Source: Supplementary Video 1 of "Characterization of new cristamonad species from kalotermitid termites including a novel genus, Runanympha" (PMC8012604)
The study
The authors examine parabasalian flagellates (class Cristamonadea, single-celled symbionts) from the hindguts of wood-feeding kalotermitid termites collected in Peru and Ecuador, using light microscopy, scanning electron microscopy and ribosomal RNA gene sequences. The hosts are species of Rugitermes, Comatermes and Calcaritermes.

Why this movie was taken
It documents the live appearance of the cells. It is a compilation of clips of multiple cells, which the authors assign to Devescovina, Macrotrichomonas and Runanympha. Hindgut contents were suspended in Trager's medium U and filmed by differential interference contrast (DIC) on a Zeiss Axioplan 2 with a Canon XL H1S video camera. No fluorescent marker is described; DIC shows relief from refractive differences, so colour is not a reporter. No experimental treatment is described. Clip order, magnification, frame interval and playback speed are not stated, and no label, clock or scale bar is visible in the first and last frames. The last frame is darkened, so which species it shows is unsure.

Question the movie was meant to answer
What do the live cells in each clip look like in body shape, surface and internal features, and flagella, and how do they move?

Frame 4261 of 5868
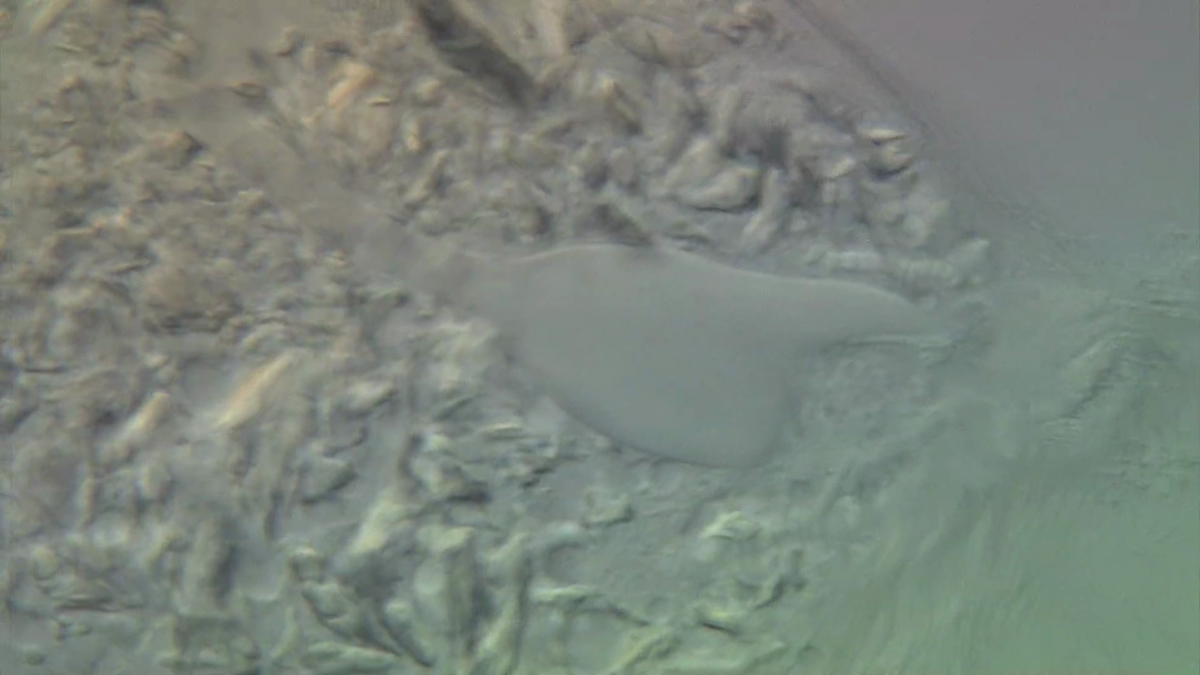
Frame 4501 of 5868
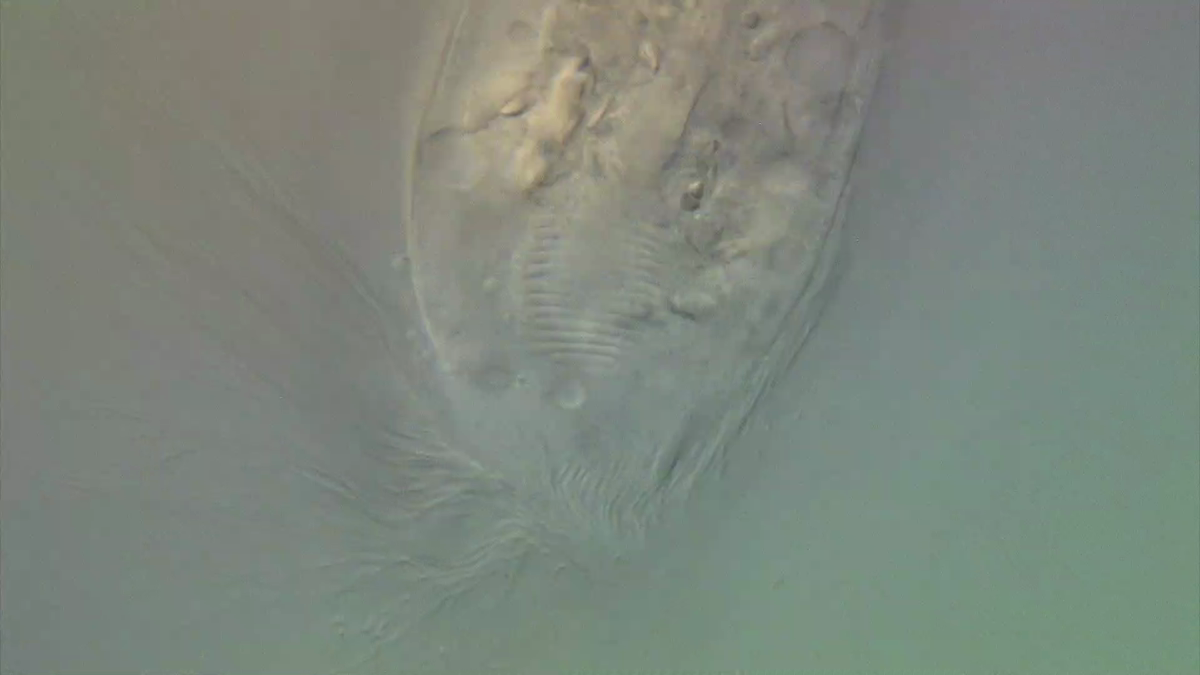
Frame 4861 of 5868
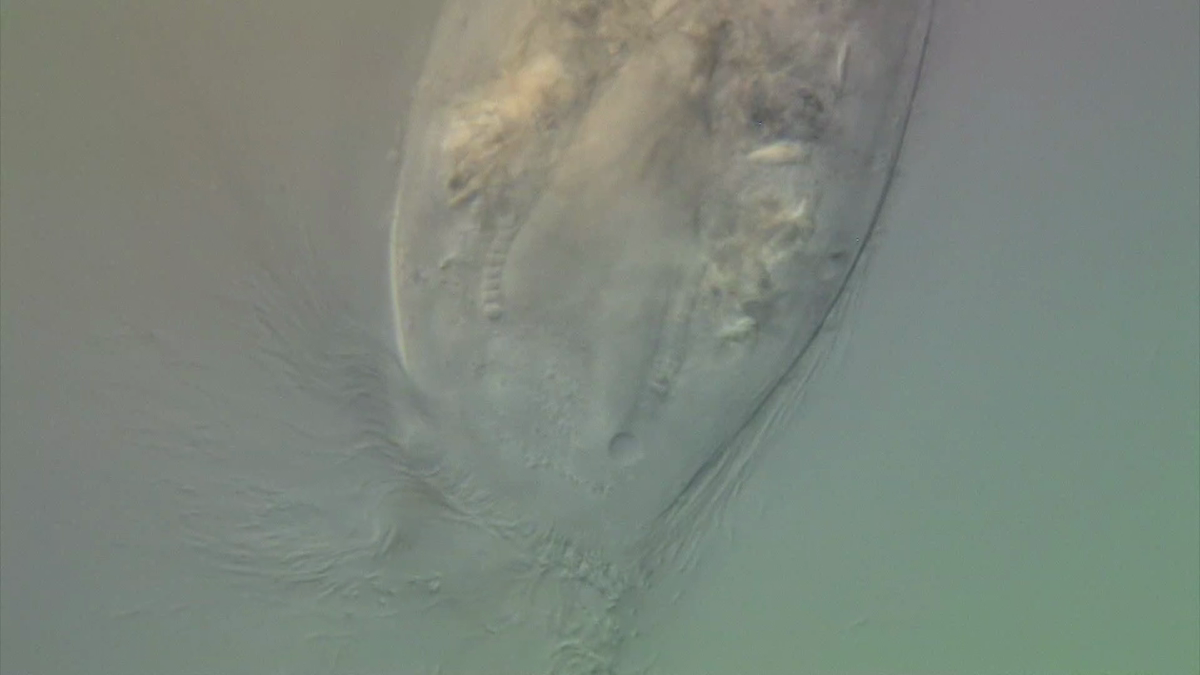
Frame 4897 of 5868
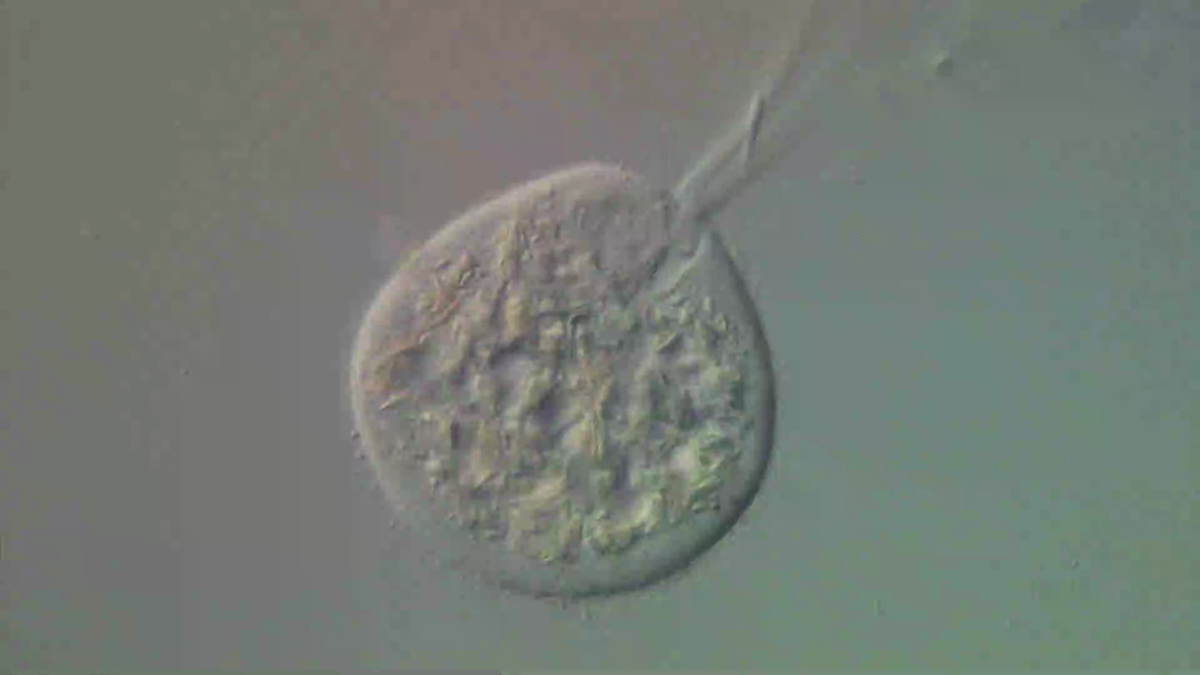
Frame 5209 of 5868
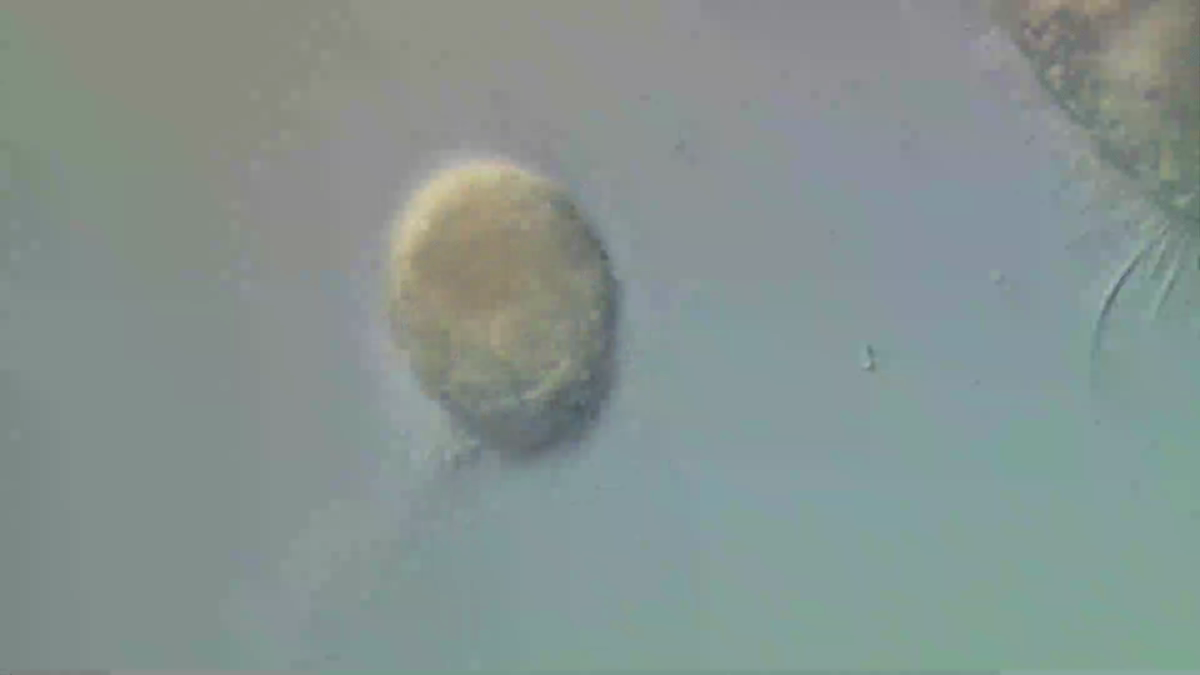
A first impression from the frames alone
Ladder-like Golgi forms hoops or a coil around a smooth central column. Frames: at one depth about a dozen evenly spaced ridges cross the midline. At other depths they part into two banded rows beside a smooth column, one looking like a string of beads, while the cell holds still. Knowledge: parabasalids have striated parabasal bodies, often wound round the axostyle. Inference: this is an optical section series through a wrapped Golgi, either one helix or separate stacked hoops. The even pitch and the tapering of the rows toward the front suggest a scaffold sets the spacing. The movie does not show what sets it or what fills the core.

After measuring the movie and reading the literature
Ribbed organelle wraps a rod inside gut flagellate
Focusing through one termite-gut protist shows evenly spaced ribs crossing one face of a smooth inner rod and then separating into a row on each side, which fits the coiled parabasal fibres that the source paper already describes and labels.

Two tests that a full wrap would need are missing or came out against it: no ribs were found crossing a second face of the column (0 of 8 deeper frames), and coil could not be told from hoops. Markers for Golgi, tubulin or DNA do not exist in this movie. 'Wrapped all the way round' therefore rests on the authors' description.

What is seen is clear in one cell. In the uncaptioned cell after the Runanympha illapa clips, about a dozen ridges cross the midline of the front third at frames 4521-4561. At other focus settings they part into two banded rows beside a smooth column. Midline spacing is 11-12 px with autocorrelation 0.69, and both side rows repeat at similar lags, while blank medium gives nothing. A periodicity search finds the ladder in 60-67 of 84 midline windows at the crossing focus and in none once the rows have parted. The band vanishes and returns as focus reverses, while edge features shift only a few pixels, so this is depth rather than movement. Ten of thirteen ridges traced consistently over the middle of the arch; three at the front jumped. The late string of beads is visible, but its pitch is not regular enough to measure (autocorrelation 0.04).

Of five other Runanympha clips, one (4291-4461) shows beads beside the column and ribs across it by eye. Its measurements are weak, and wood clutter scores as high in the periodicity search. The other four show no resolved ladder, but the test could not have excluded one.

The ordinary explanation fits: parabasal fibres around the axostyle. The source paper reports fibres visibly coiled around a thick axostyle in all seven species, unbranched in both Runanympha species, and uses this in the genus diagnosis. Fig. 3A-C and Fig. 2F label them. Golgi association is general parabasalid knowledge in print, not shown here. The 'unknown core' corresponds to what the authors label axostyle.

Left as new is a rib count and a pixel pitch in one cell, with its appearance by depth. The idea that a scaffold sets the spacing is untested, and regularity could equally come from turns packed side by side (inference). I rate the observation confirmed in one cell, the parabasal reading supported, full closure and coil form not shown by the movie, the scaffold unsupported, and the finding already in the source paper.

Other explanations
(1) Separate stacked hoops, about 10%: not excluded. Ridge slope at 4541 runs from -1.6 to +14.5 degrees across the arch, so helical pitch cannot be separated from tilt and curvature. (2) A one-sided arch that does not close behind, about 10%: not excluded, and the missing second crossing (0 of 8 frames) leans slightly its way; the authors call it a coil. (1) and (2) are forms of the same organelle. (3) Surface folds or rows of bacteria, about 2%: ridges lie inside the outline and flank an internal column. (4) Cell movement rather than focus, about 2%: the band disappears and returns while other features stay within a few pixels. (5) Video banding, under 1%: blank field 0 of 1102 windows.

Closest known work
PMC8012604 (opened, source) is nearest: same structure, same movie, already named and figured; left as new is only a rib count and pixel pitch in one cell and its appearance by depth. It says Placojoenia and Projoenia also have unbranched coils; their original papers were not opened. PMC3253790 (opened, passages): the parabasal apparatus is a Golgi complex with striated fibres; no coil geometry found. PMC13071381 (opened, passages): Trichomonas parabasal filaments follow the Golgi and show periodic bands, a finer cytoskeletal pattern not to be equated with these ribs. PMC5703945, PMC2719052 and PMC3601090 (opened by keyword): nothing comparable found.

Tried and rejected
Coil versus hoops from ridge slope and tracing: undecided, 3 of 13 traces jumped. Pitch in the second cell: lag 12, r 0.42 in the bead row at 4351, but 0.05 at 4291 and 0.05 at lag 11 in the ribs at 4411. The windowed periodicity search does not rescue it: best scores in that cell were 0.66-0.77, some falling on the column edge or flagella, and wood-filled clips without a visible ladder also reached 0.69-0.76. The search discriminates in the target (0.86-0.88) but not in cluttered cells, so neither its hits nor its misses there count. Far-side crossing searched and not found. Macrotrichomonas secoya clips viewed, not measured. No micrometre scale: the Fig. 3 caption gives no bar length.

